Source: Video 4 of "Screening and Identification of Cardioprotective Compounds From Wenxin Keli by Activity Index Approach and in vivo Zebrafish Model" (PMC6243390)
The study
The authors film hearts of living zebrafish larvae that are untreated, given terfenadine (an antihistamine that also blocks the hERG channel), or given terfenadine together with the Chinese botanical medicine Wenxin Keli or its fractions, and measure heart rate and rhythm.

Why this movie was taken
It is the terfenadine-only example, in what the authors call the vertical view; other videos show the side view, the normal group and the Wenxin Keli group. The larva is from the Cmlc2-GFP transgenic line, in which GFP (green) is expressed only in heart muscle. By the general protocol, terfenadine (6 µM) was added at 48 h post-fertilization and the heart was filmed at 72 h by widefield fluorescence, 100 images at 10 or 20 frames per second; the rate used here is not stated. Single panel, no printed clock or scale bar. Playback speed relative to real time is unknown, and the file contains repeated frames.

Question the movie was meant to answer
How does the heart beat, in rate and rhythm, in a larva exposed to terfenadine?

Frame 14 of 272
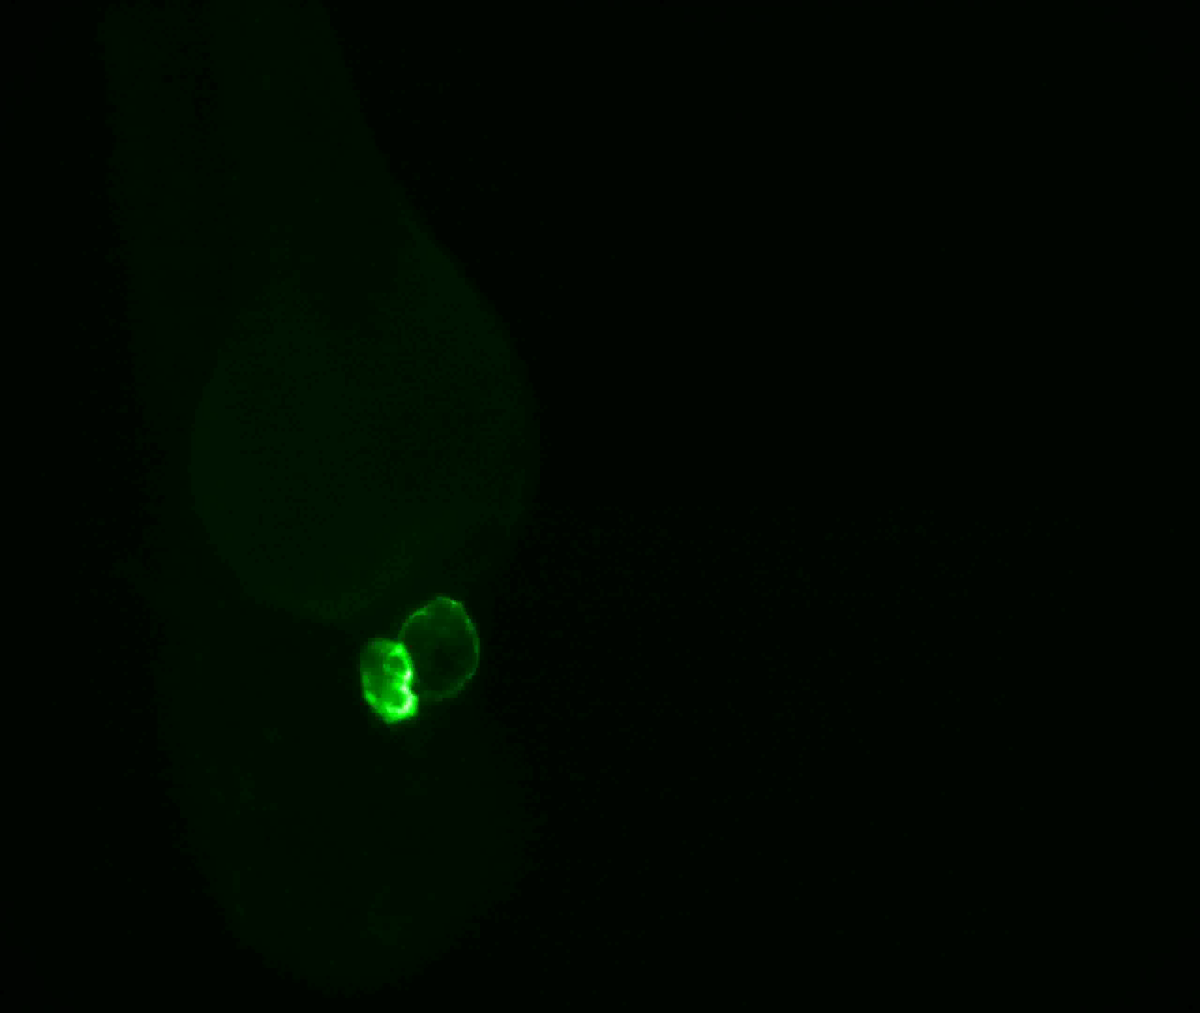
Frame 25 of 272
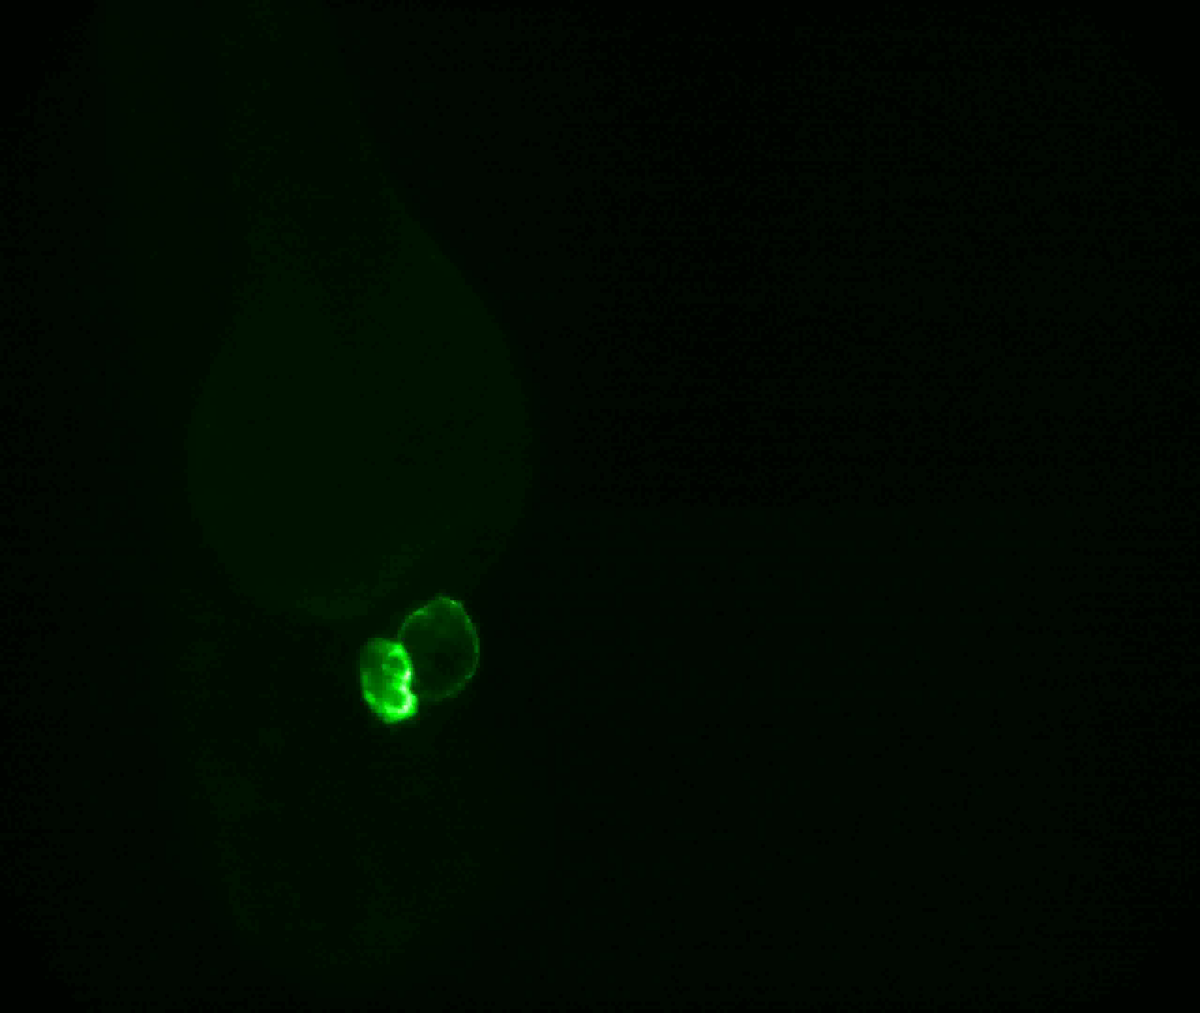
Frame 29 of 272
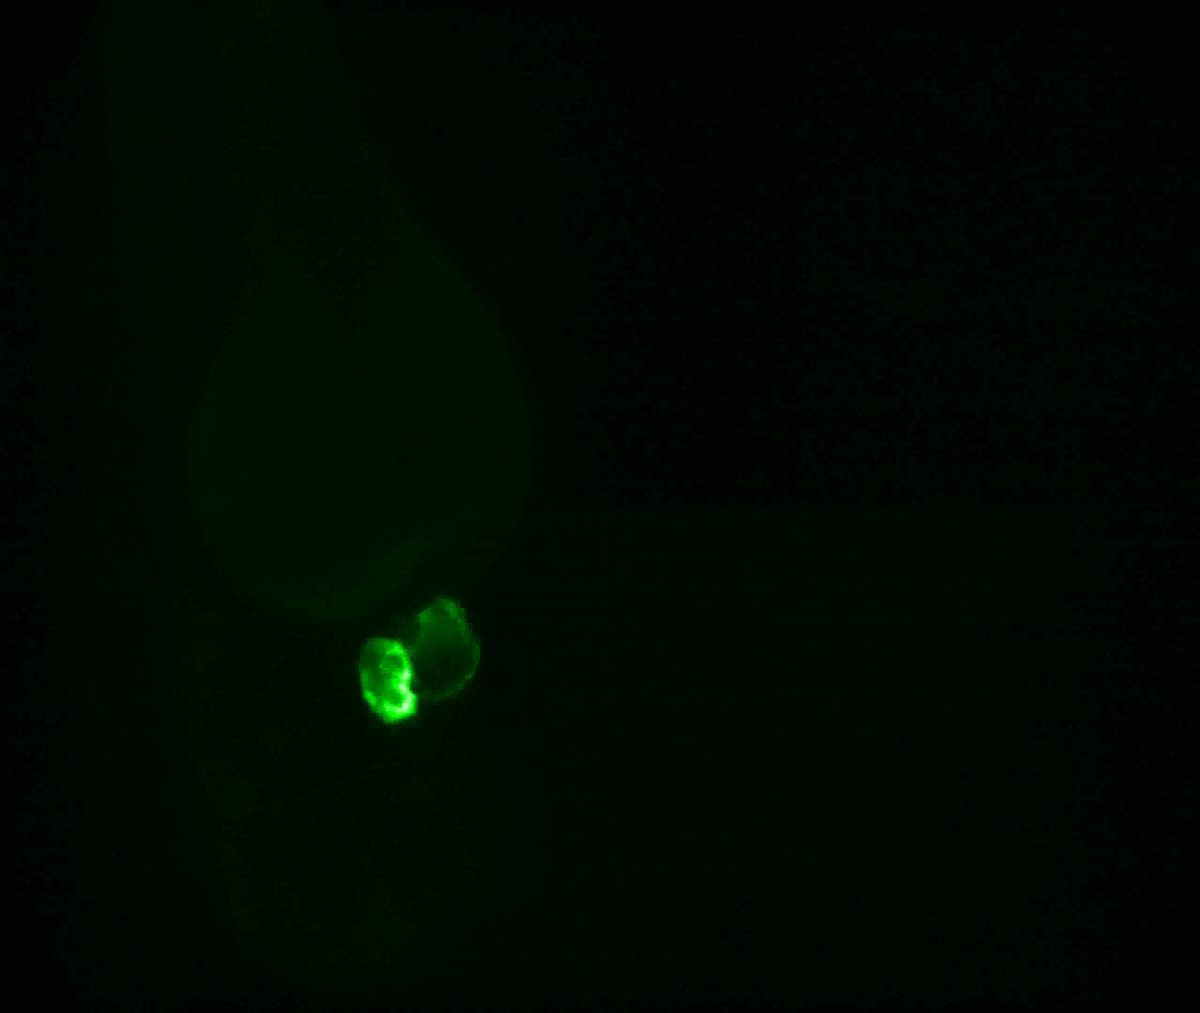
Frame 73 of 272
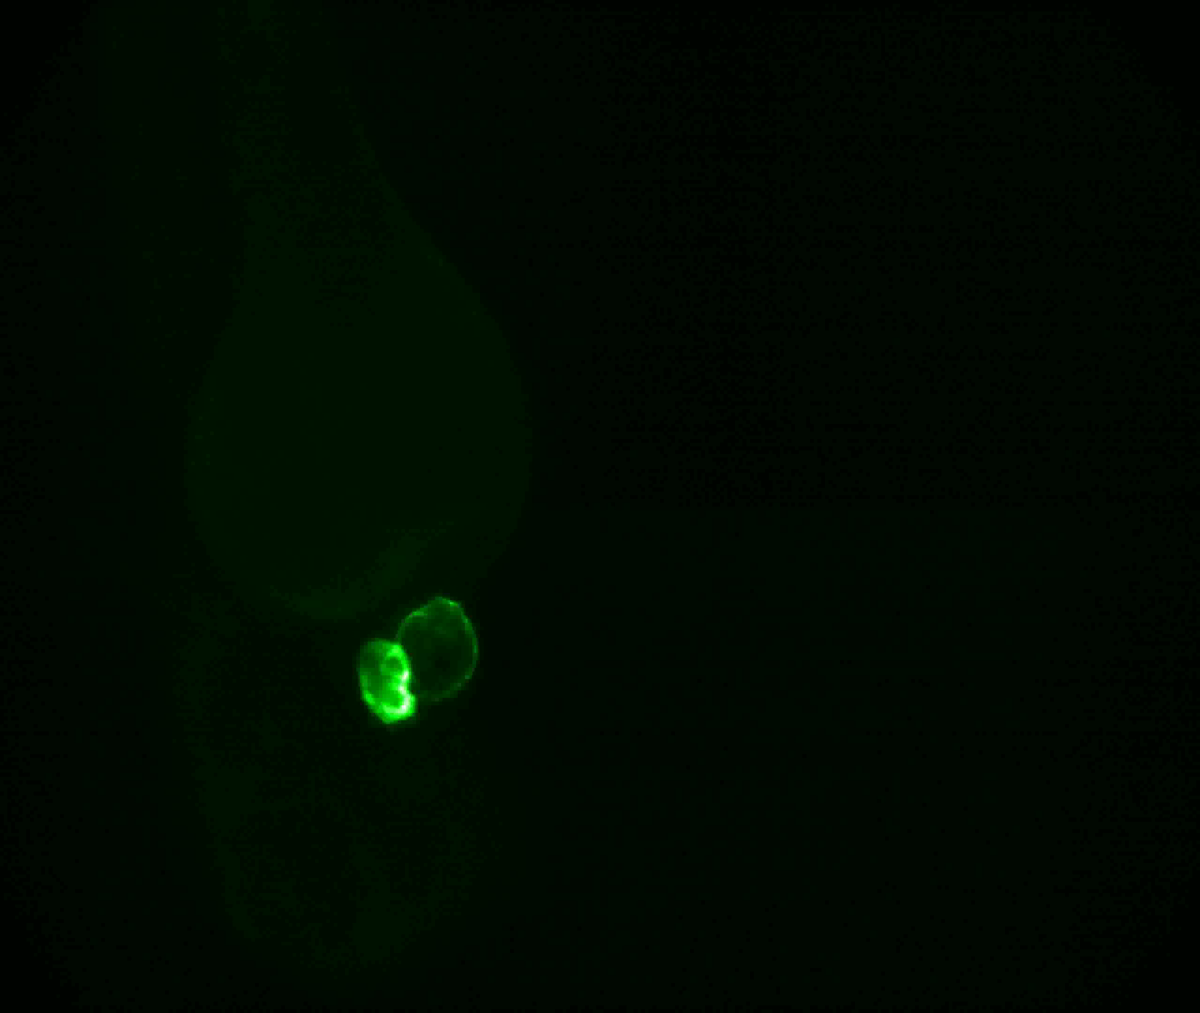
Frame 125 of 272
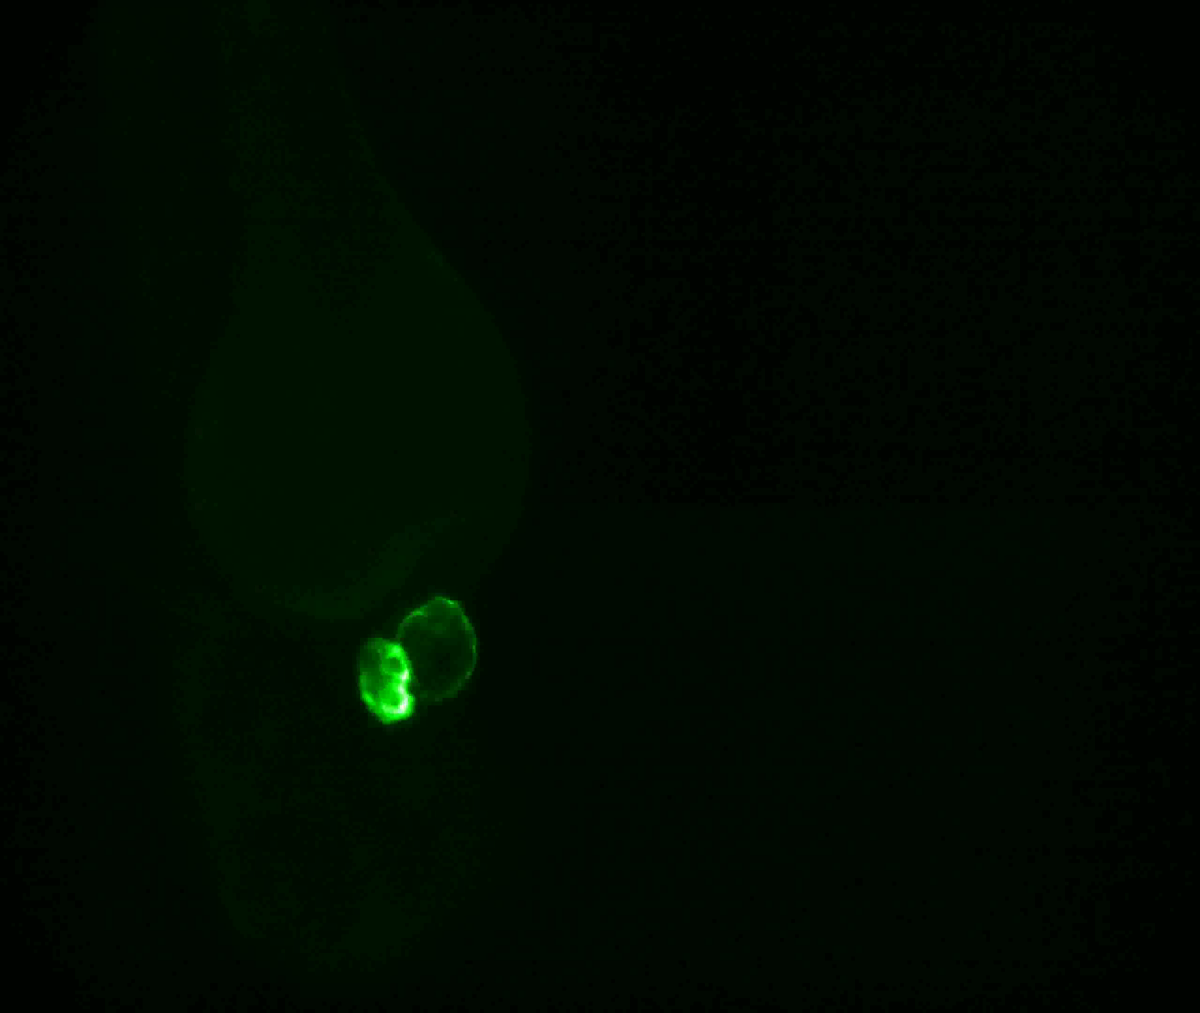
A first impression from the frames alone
A fully relaxed ventricle still misses a beat, so block outlasts the visible contraction. The notes explain missed beats by muscle still contracted, and so probably still depolarised. Beat 4, near frame 78, does not fit easily. The lower ventricle had cleared to rest by about frame 61 and looked resting for roughly 17 frames, yet the atrial contraction drew no delayed filling-in. The ventricle then answered beat 5. If relaxation roughly follows repolarisation, as in normal heart muscle, some failure persists after repolarisation. Candidates are slow recovery of sodium or calcium channels (terfenadine is known to block channels other than hERG), slow recovery of the atrioventricular canal, or a voltage plateau that no longer holds tension. A pure long-action-potential account would need the last of these.

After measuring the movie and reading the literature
Ventricle skips some beats after it has relaxed
In two movies of zebrafish larvae given terfenadine, the ventricle failed to answer some atrial beats (2 of 6 cleanly in one, 4 of 8 cleanly in the other) although its muscle already looked relaxed; why it failed cannot be told from shape alone.

What cannot be settled comes first: the movies show muscle shape, not voltage, so the cause of the missed beats is untested.

The heart in Video 4 has a thin, large atrium and a small, bright ventricle that answers only some atrial beats. I removed repeated frames, corrected bleaching and drift, and scored ventricular shape after each atrial contraction against a template from the other conducted beats. Beats 2, 5, 7 and 9 are conducted (0.69-1.22). Of six scored blocked beats, 3, 6 and 10 arrive on a contracted or partly relaxed ventricle (-0.93, -0.57, -0.70), 8 on a nearly relaxed one (-0.22), and 4 and 11 on a resting-shape ventricle (0.002, -0.02). The observation at beat 4 therefore stands, although relaxation was about three-quarters complete at frame 61 and full only near 73. Beat 4 is not the sole exception, and half of the blocked beats fit the simple still-contracted account.

In the other terfenadine-only movie, the lumen signal puts all eight blocked beats near rest (drop -1.3 to 1.9 against 22.7-24.9 when conducted), but the stricter hole-area signal clears only the second of each pair, four of eight. Two of two controls miss no beats. In Video 6, with Wenxin Keli, the two missed beats examined fall on a ventricle not yet relaxed, so the claim stays with these two movies.

Timing offers an economical account. Beat 3 came early, so beat 4 fell 50 frames after the last conducted beat. Intervals of 19-35 frames also failed; 53, 55 and 77 conducted. One recovery time just above 50 frames fits, but the margin is about one camera image and rests on one beat. Concealed conduction of beat 3 is not excluded.

What sets the recovery time is inference: a long action potential that no longer holds tension, or slow recovery of channels or of the AV canal. Failure after visible relaxation is shown; failure after repolarisation is not.

The source paper reports AV block and whole-heart traces, not ventricular state at missed beats. The nearest opened paper says the ventricle 'remained contracted' during missed excitation; these movies give counterexamples. Terfenadine 2:1 block and post-repolarisation refractoriness in zebrafish are both already in print, and one opened paper says no evidence links other channels to 2:1 block. This is a new case of a known kind: a caution against reading every missed beat as a still-contracted ventricle.

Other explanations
1. Ventricle still contracted at every missed beat (PMC8533351). For: 3 of 6 blocked beats in Video 4 (A3, A6, A10), first-of-pair beats in Video 3 by hole area, 2 of 2 in Video 6. Against: A4, A11; 51, 117, 181, 247 in Video 3. Under 5% as the full account, but it describes many of the beats.
2. Weak or out-of-plane contraction after A4. For: single widefield plane, coarse sampling, transient index rise at 81; no independent quiet-window null was available. Against: 0.002 against 0.69-1.22; Video 3 repeats it from the side. About 5%.
3. Concealed conduction of A3 resetting AV-canal recovery. For: A3 precedes the exceptional miss. Against: A5, A7, A9 conduct about 10 images after a blocked beat, A4 fails 11 images after one. About 15%; not excluded.
4. AV dissociation with ventricular escape. Against: all 4 ventricular beats start within one image of an atrial peak. Under 3%.
5. Compression or repeated-frame artefact. Against: refresh jumps fall every 12 frames whatever the beat. Under 3%.
6. A4 atrial beat too weak. Against: its signal (52) is among the largest. Under 3%.

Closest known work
Nearest, opened (passages): PMC8533351. 10 µM terfenadine for 24 h from 3 dpf gave a 2:1 block in 94% of larvae; 'during the missing ventricular excitation, the ventricle remained contracted', read as a prolonged plateau. Same drug and block; differs in dose and age (6 µM from 48 h here), and here some missed beats fall on a relaxed ventricle. What is left as new: only that relaxed-ventricle misses occur, in two movies.
PMC7844309 (opened passages): review; 2:1 block is standard with hERG blockers; 100 nM terfenadine prolongs the action potential 58% with 2:1 capture (citing Arnaout 2007); breakdance mutants; post-repolarisation refractory period already measured in zebrafish hearts (citing Shi 2020).
PMC3620317 (opened passages): 3 dpf ECG, QT prolongation and 2:1 block with terfenadine; says terfenadine may block other channels but that there is no evidence for 2:1 block from other channels, which speaks against the novel case.
Abstracts only: PMC4139393, PMC7736464 (electrical can outlast mechanical systole); PMC6162288 (terfenadine slows conduction in human stem-cell cardiomyocytes).

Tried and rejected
Raw edge and region intensities: confounded by atrial tug and bleaching. Ventricle PCA: component 5 marks the four conducted beats; a lead only. Quiet-window null: no window long enough without an atrial beat, so no independent null. Not run: detrending without frames 73-78, a score for Video 5, a paired voltage test. Searches for voltage plus wall motion at missed beats found no direct measurement. Times in seconds not given because the frame rate is unstated. Corrected from my first draft: failing intervals are 19-35 and 50 frames, not 16-27; Video 3's strict count is 4 of 8, not 8 of 8.

